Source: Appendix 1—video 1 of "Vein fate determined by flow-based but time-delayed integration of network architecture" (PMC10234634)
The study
The authors film vascular networks of the slime mold Physarum polycephalum during spontaneous reorganization, and measure vein radius and internal flow to ask how veins adapt. No genetic or drug treatment is described.

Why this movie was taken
It is one of the close-up data sets (vein #A; the frames do not label which vein this is). Networks grew from microplasmodia between two agar layers and were imaged at high magnification for about an hour. Single-panel bright field, no fluorescent marker: veins appear dark on a light background, and particles naturally present in the cytoplasm serve to track flow. Vein walls contract rhythmically, with a period of about 1-2 min. Frames come as 5 at 60 ms, then 1 at 5 s; the long exposure typically appears as a bright flash. Stated scale 0.574 µm/pixel, perhaps for the original pixels. The printed clock runs 0:00:00 to 0:07:14 (h:m:s), but the stated frame intervals imply about 80 min, so it may show playback time.

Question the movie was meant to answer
How do the vein's radius and the flow inside it behave over the recording?

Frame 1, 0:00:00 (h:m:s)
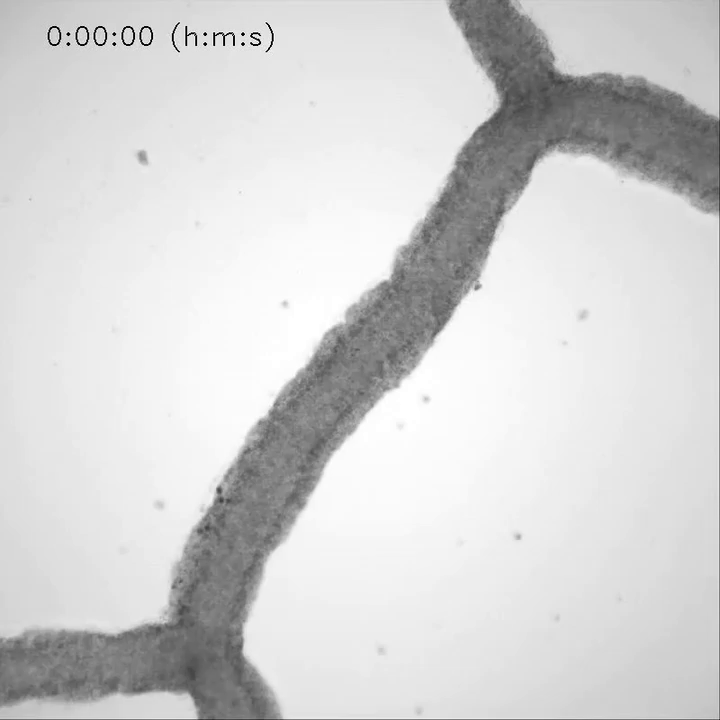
The vein is one tube of a *Physarum* plasmodium, a single giant cell with many nuclei whose cytoplasm is shared throughout the network. Its wall is gel-like ectoplasm containing contractile actomyosin, and its lumen carries fluid endoplasm with nuclei, organelles and granules. From other work, the actomyosin contracts rhythmically, coordinated across the network, and squeezes the endoplasm back and forth in shuttle flow, spreading nutrients and signals. On top of this 1-2 min rhythm, the mean radius can drift over tens of minutes as wall material is added or withdrawn. The recording asks how radius and flow, and hence probably the shear on the wall, relate over time as the unperturbed network reorganizes.

At the start, the vein is wide and continuous, joining a three-way junction at each end, and its caliber is broadly similar to its neighbours'. A paler, granular, slightly lobed rim, probably ectoplasm, flanks a denser core of endoplasm, and no constriction interrupts the path between junctions. The vein therefore looks structurally able to conduct flow. A few dark granules near one wall may be lodged in the ectoplasm. One frame cannot show flow direction, contraction phase, or whether the vein is growing, stable or shrinking.

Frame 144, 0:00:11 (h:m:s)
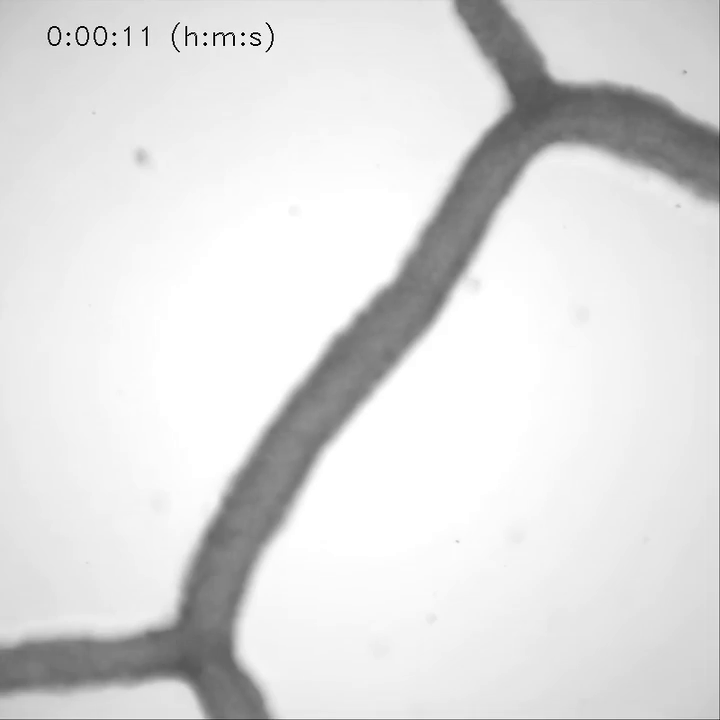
The vein is pumping, and its mean width is already slipping. It goes through between two and three contraction cycles here, refilling after each, and each dilation and each constriction is a little narrower than the one before. It ends about a fifth narrower than at the start, roughly half because this view catches a contraction and half because the mean has fallen about 10%. The connecting veins pulse nearly in step and also thin, while both junctions stay in place and open. The rhythm probably comes from actomyosin tension in the ectoplasm rising and relaxing. Because cytoplasmic volume is roughly conserved over minutes, some endoplasm has probably moved into parts of the plasmodium outside the field, although the vein's depth cannot be seen.

If the clock is playback time, these 11 s represent about 2 min and one cycle takes about 45 s, on the fast side for *Physarum*, where about 100 s is typical (PMC8782570).

The margin looks smoother mainly because focus is being lost. This also blurs the granules, so that flow cannot be judged, and makes the earlier rim-and-core reading less certain.

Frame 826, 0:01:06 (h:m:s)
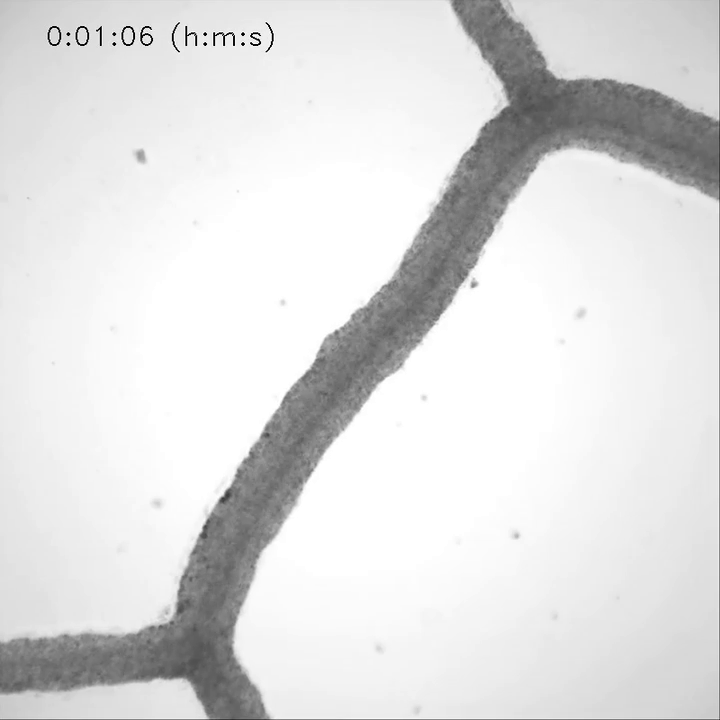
The vein keeps pumping through about 15 contraction cycles while its mean width sinks further and then partly recovers. If the clock is playback time, this is about 10 min, with roughly 40 s per cycle. The mean falls until about 0:00:25, to about a fifth below the start, then climbs and levels off about 12% below it, close to where this interval began. The earlier slow loss of mean radius was therefore real but reversible, a drift under the rhythm rather than a single contraction. The connecting veins dip and recover too, so endoplasm probably left this region and came back. Relaxing ectoplasmic actomyosin probably lets it push the walls outward.

With focus restored near 0:00:24, the granular rim and denser core reappear, supporting the ectoplasm-endoplasm reading. The core is distinct when the vein is narrow and fades when it is wide; the fluid lumen may be changing shape with contraction, but focus could contribute. Dark granules near the lower junction keep their place along the wall, consistent with being held in gel. Flow direction remains unresolved.

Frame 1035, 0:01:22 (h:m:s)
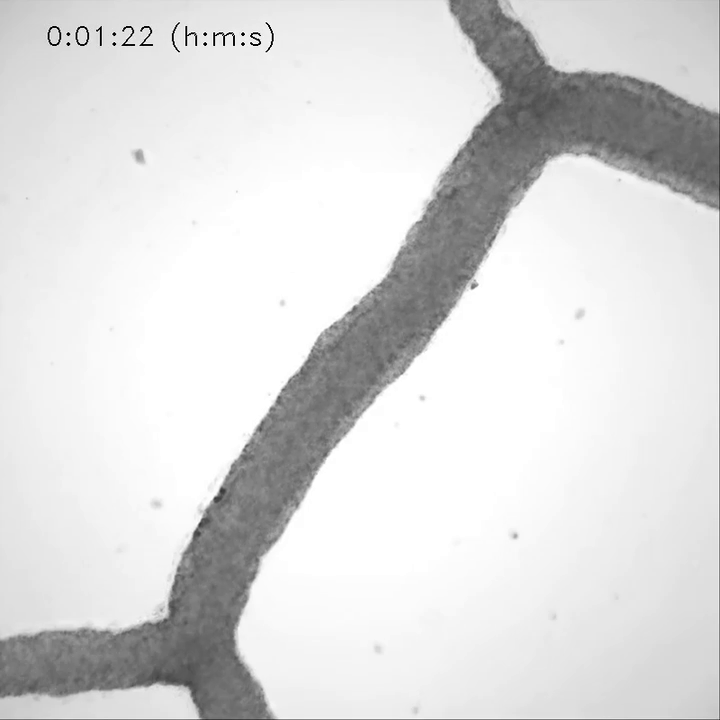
The vein is pumping rhythmically and its mean width is rising. It passes through about four cycles of dilation and constriction, with both junctions open. If the clock is playback time, this spans about 3 min and one cycle takes just under a minute, consistent with the actomyosin rhythm. Successive dilations become wider and the constrictions shallower, so the mean rises by about a tenth along the main vein and more than that in the upper neighbour. The neighbouring veins widen and narrow in step with it, with no clear delay, so endoplasm is probably exchanged with plasmodium outside the field.

With granules sharp throughout, defocus is a weaker explanation for the changing core. The core is narrow at the tightest constriction, but in the wide phase at the end it fills most of the vein, leaving a thin pale rim. Endoplasm has probably distended the lumen and stretched the ectoplasm. The dark granules shift outward with the wall, as expected if held in gel.

Flow direction remains unresolved.

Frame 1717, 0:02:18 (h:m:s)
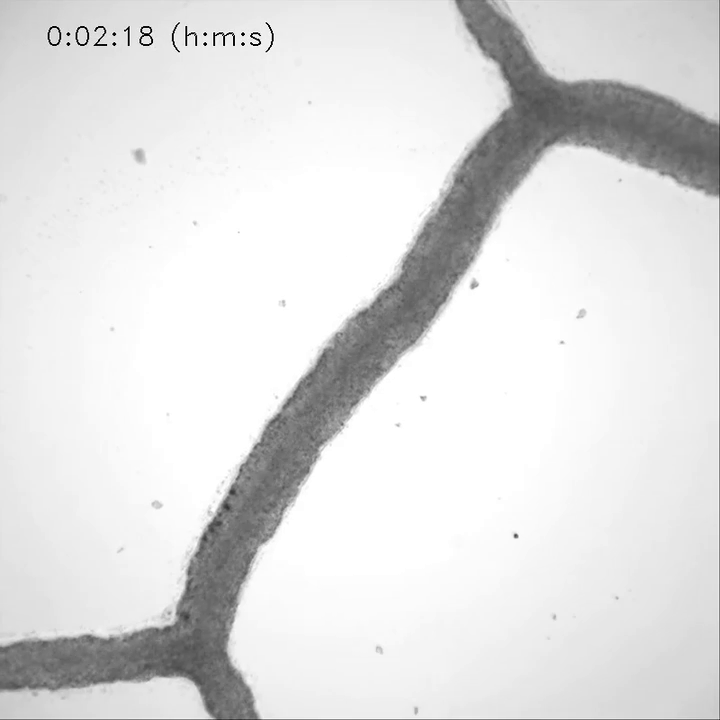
The vein and its neighbours swell further and then start to shrink while they keep pumping. The mean width goes on rising until about 0:01:45, nearly back to its level at the start of the recording, then drifts down, ending about a tenth below that peak at mid-length. About a dozen contraction cycles ride on this, each taking just under a minute if the clock is playback time. The final view shows the vein roughly a quarter thinner than the first, but most of that difference is phase, from a dilation to a constriction. Both junctions stay open. The upper side branch did not share in the swelling, and its mean width begins to fall near the end. Probably, ectoplasmic actomyosin pulls the walls inward at each stroke, while a slower outflow to plasmodium outside the field lowers the mean.

As the vein narrows, its core becomes distinct and lengthwise-banded between granular rims, then blends in at the narrowest view, so core and rim boundaries do not simply track lumen size. The dark wall granules move inward with the margin, again consistent with being held in gel. Faint outlines outside the retreating wall may be slime left behind. Flow direction remains unresolved.

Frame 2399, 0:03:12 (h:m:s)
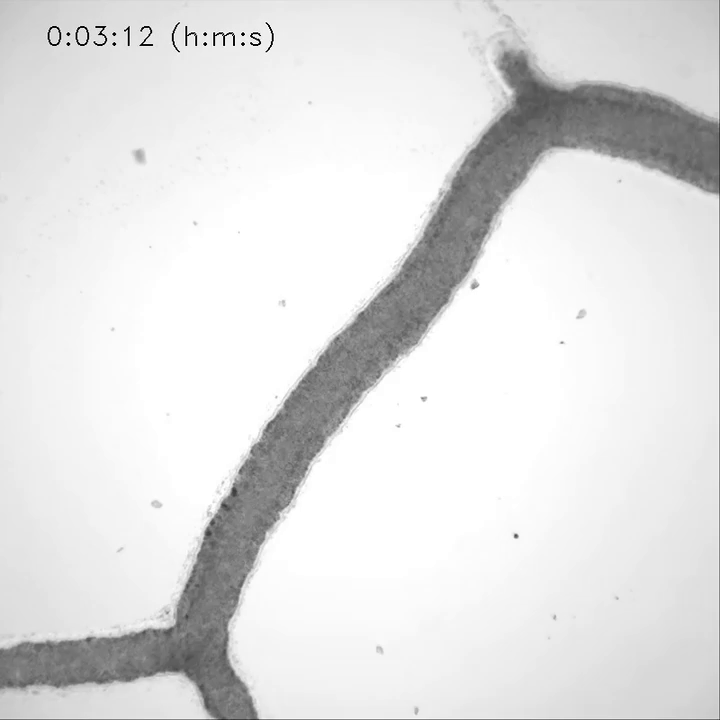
The network is reorganizing: the upper side branch has lost its connection and is being drawn back into the junction. Its mean width falls by about a third before any end is seen. A blind tip then enters the field at about 0:02:59, and within about 2 min, if the clock is playback time, the stump shortens to about half. The break itself lies outside the field. The stump pulses as it shortens, turning pale at some moments and dark at others, so endoplasm is probably still pushed into it at each stroke. Probably, actomyosin contraction retracts it and the plasmodium recycles its cytoplasm; the faint outlines left along its path fit abandoned slime and membrane. The branch's earlier thinning was true shrinkage, not just pumping.

The main vein keeps pumping about once every 50 s, but its mean width declines by about 13-17% along its length. The upper neighbour loses about as much and the lower left branch about a quarter. This loss is regional, so endoplasm is probably leaving the field. With the branch closed, the upper junction is becoming a simple bend, and flow there must pass between the vein and its one remaining neighbour. Flow direction remains unresolved.

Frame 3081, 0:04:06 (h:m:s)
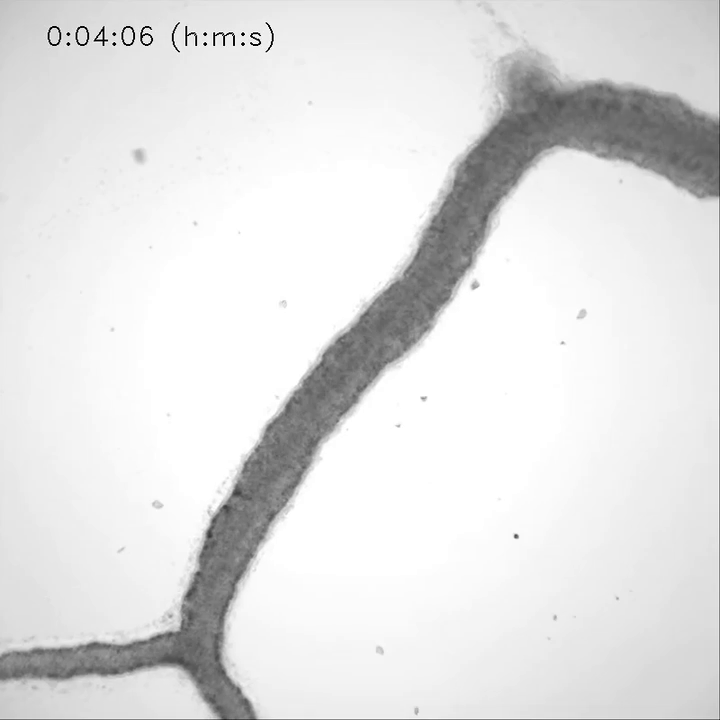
The network swells and shrinks again over several minutes, and the lower branches come out of it thinner. The main vein's mean width rises by about a quarter at mid-length to a peak at about 0:03:44, then falls back to where this interval began. The lower left branch hardly joins the swelling and ends about a fifth narrower, and the lower right branch ends about a tenth narrower, so both have lost radius beyond pumping. The upper neighbour swells most lastingly: it peaks slightly later and stays about a tenth wider than at the start, so endoplasm may be shifting toward it. The contraction strokes themselves stay in step in all these veins, at about 50 s per cycle if the clock is playback time.

The retracting stump is almost wholly absorbed within about 3 min. A blunt, pale-fringed lobe then swells from the same spot as the veins reach their widest, and persists, so retraction is not simply one-way; pressurized endoplasm is probably pushing out a weak patch of ectoplasm there.

Near peak dilation the vein's rim is coarse, with pale pockets, perhaps folds or vacuoles in the ectoplasm. Flow direction remains unresolved.

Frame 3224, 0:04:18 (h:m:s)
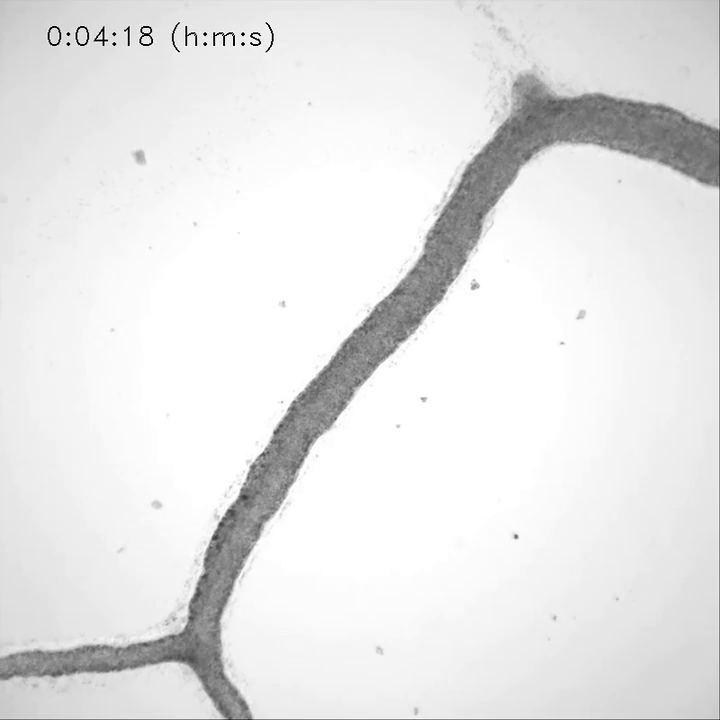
The vein contracts three times while its mean width falls. Each dilation is smaller and each constriction tighter than the one before, so the last view, at a constriction, is about 30% narrower than the first. The mean drops by about a fifth at mid-length and slightly less near the lower junction. If the clock is playback time, this happens in about 2 min. A single stroke takes off a quarter or so of the width in about 25 s, and each refill restores less than was lost. The rhythm is probably actomyosin contraction, while the falling mean suggests endoplasm leaving the region.

The interior turns slightly paler between darker granular margins at the last constriction. The light path through cytoplasm has probably shortened, hinting that the tube thins in depth too.

The upper neighbour pulses in step and loses about a sixth of its mean width, so its longer swelling was not lasting growth. The lower left branch also pulses and thins a little. The lobe at the upper bend shrinks to a small nub, suggesting that it deflates when the veins do. Specks left outside the retreating wall fit abandoned slime. Flow direction remains unresolved.

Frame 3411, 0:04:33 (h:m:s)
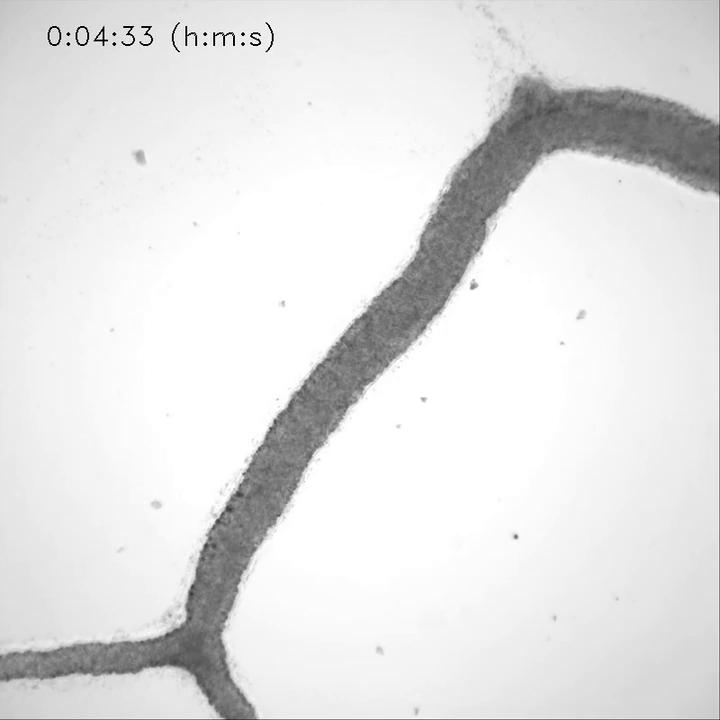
The vein pumps vigorously about a new, lower mean width. It passes through nearly four cycles, each swinging by roughly a quarter of its width and lasting under a minute if the clock is playback time. The strokes are fully reversible, as expected if ectoplasmic actomyosin tension rises and relaxes while endoplasm leaves and returns. The mean, however, stays where the preceding fall left it, with at most a slight upturn at the end. The single wide view at the end is a dilation, not a recovery.

The upper neighbour swings in step with the vein and its mean begins to rise a little ahead of it, so the two share endoplasm rather than trading it stroke by stroke. In some constrictions, lengthwise bands separate its rims from its core, perhaps ectoplasm thickening or folding as the lumen is squeezed.

The lower left branch also pulses. Its dilations become slightly smaller while its constrictions barely change, so net shrinkage continues there only slowly. The nub at the upper bend persists without regrowing a branch. Flow direction remains unresolved.

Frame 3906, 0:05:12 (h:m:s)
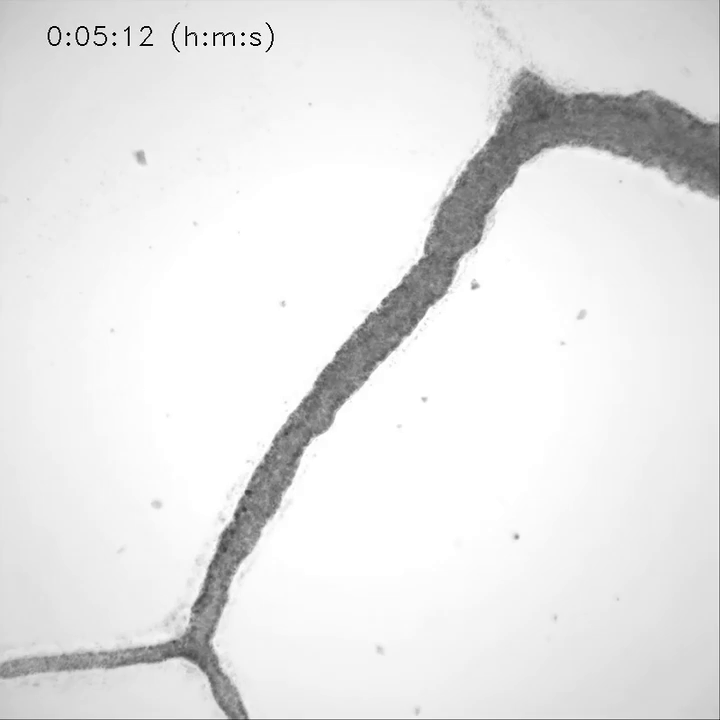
The vein swells once more and then loses caliber, most of all beside the lower junction. Its mean width rises by about a quarter at mid-length and in the upper half until about 0:04:53, but hardly at all near the lower junction, then falls through the last 3 min or so of an interval of about 7 min, if the clock is playback time. By the end the mean is about a quarter below its starting value near the lower junction, slightly lower at mid-length and almost unchanged in the upper half. The final view catches a constriction and so looks thinner still. This gradient favors net shrinkage starting from the lower end.

The lower left branch loses about 40% of its width even while the rest swells, and its far part turns paler, although it still reaches the edge of the field. The lower right branch thins less. The upper neighbour swells by about a quarter and keeps about half of that. The lobe at the bend inflates and deflates with it, so endoplasm is probably going that way, though flow direction is unresolved.

The vein's margin becomes lumpy near the widest phase, suggesting uneven ectoplasmic tension. In other work, *Physarum* tubes carrying little flow thin and disappear (PMC3935870); losing an outlet could lower flow here.

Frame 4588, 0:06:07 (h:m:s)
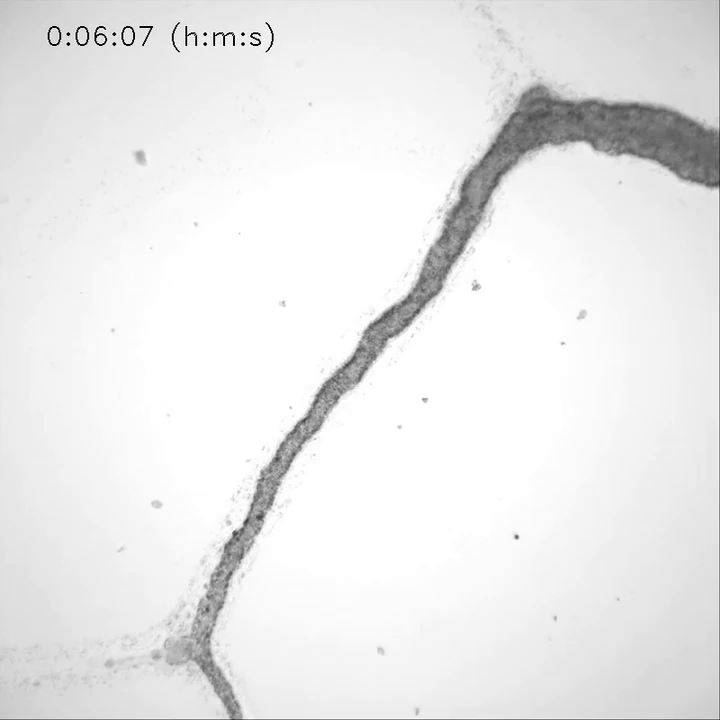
The plasmodium has now dismantled its lower left branch, and the main vein is following. The branch pales and thins from its far end toward the junction, leaving by about 0:05:42 only a faint track and a fine thread. Small beads then travel along the thread toward the junction, where a pale rounded blob swells by the end. Its cytoplasm is thus being drawn back into the network, even the late beads, while slime and membrane stay behind. The lower right branch remains connected but thin, so the main vein has only one visible outlet there.

The main vein's mean width falls by about 40% at mid-length and by about a third near the lower junction and in the upper half. A pause between about 0:05:20 and 0:05:35 interrupts the decline. It still pumps about once every 50 s if the clock is playback time, so the decline runs underneath the rhythm and is net shrinkage. The upper neighbour loses about a fifth early on, then holds steady and still pulses strongly, while the lobe draws in. The vein's wavy course suggests uneven wall tension. Lost outlets could lower flow and wall shear, but flow remains unresolved.

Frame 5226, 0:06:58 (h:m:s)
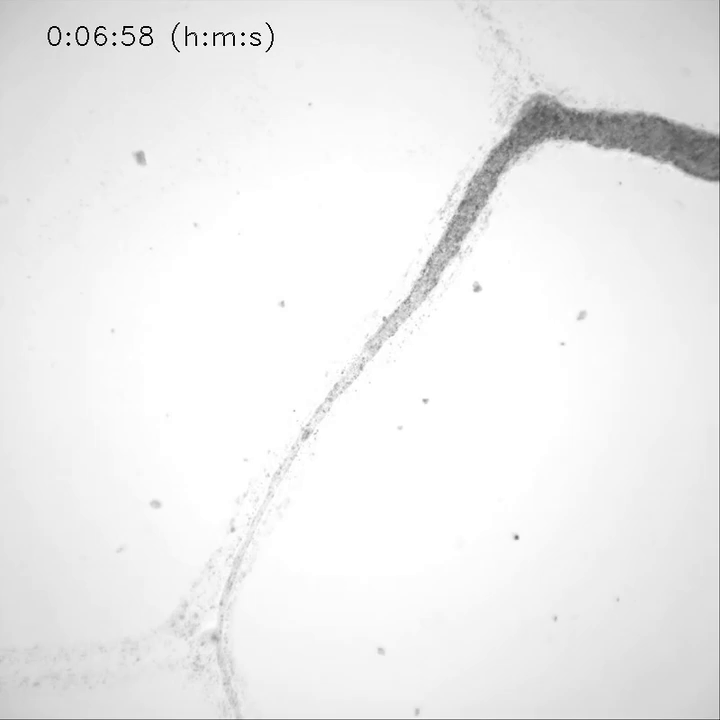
The plasmodium is now dismantling the main vein, emptying it from the lower junction toward the upper bend. Weak pulses still pass through it at first. The lower part then loses its dark content by about 0:06:40, mid-length about 10 s of clock time later, and the upper part remains a dark taper. By the end the lower half is a faint, mottled thread. If the clock is playback time, this takes about 9 min. Progressive paling without recovery favors true loss of cytoplasm over a deep contraction.

The lower right branch empties at the same time as the lower end of the vein, so neither clearly fails first. Endoplasm is probably draining past the bend; the upper neighbour stays dark but loses about a quarter of its mean width, so the volume must go beyond the field. Less through-flow would lower wall shear, though neither is measurable here.

The blob beside the lower junction swells for about 2 min, darkens and becomes pleated, then shrinks as the vein empties. It was therefore still connected and probably acted as a small side pocket for displaced endoplasm before being resorbed. Some granules remain along the old margin, fitting abandoned slime.

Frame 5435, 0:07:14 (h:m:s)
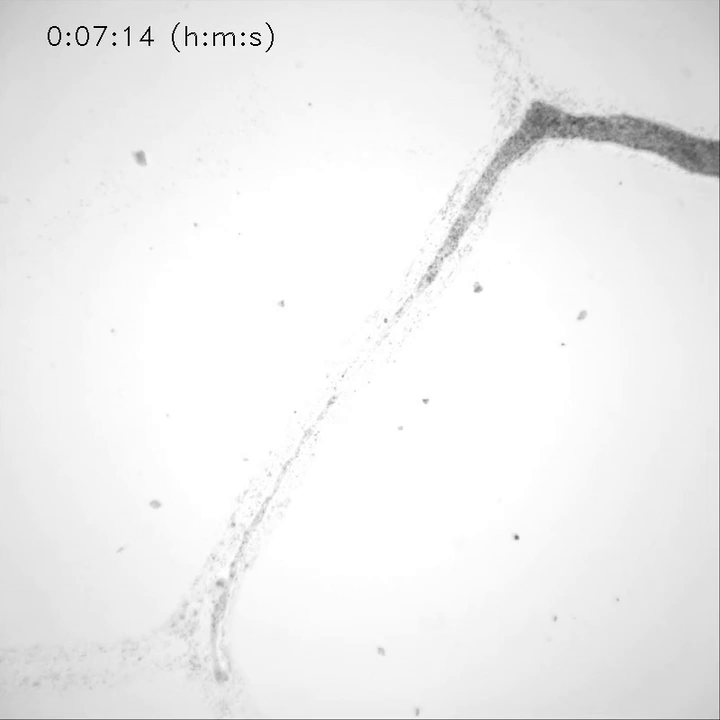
The plasmodium has almost finished abandoning the main vein, which no longer forms a visible conducting tube between its former junctions. Within about 3 min, if the clock is playback time, the middle pales to a broken line of specks, while the dark upper part shortens and thins toward the bend. Its endoplasm is probably being withdrawn into the surviving network, leaving granules and slime along the old margins.

The lower right branch now ends blindly: at about 0:07:11 its rounded tip comes into the field and retracts past the old junction's outlet within the last half minute or so. The strand there darkens and thickens slightly, and its upper end also creeps along the old course of the vein. The remnant is thus gathering and shifting toward the bend, perhaps reeled in along a hair-thin link.

The upper neighbour still pulses, through about four cycles, while its mean width falls by about 15%; the last view catches a constriction and looks thinner. Its shrinkage is therefore continuing, not just a contraction stroke. Overall, the vein's radius pulsed, drifted up and down, and then collapsed after two of its outlets had failed and together with the last one. Reduced flow remains a plausible cause, but these views never resolve it.

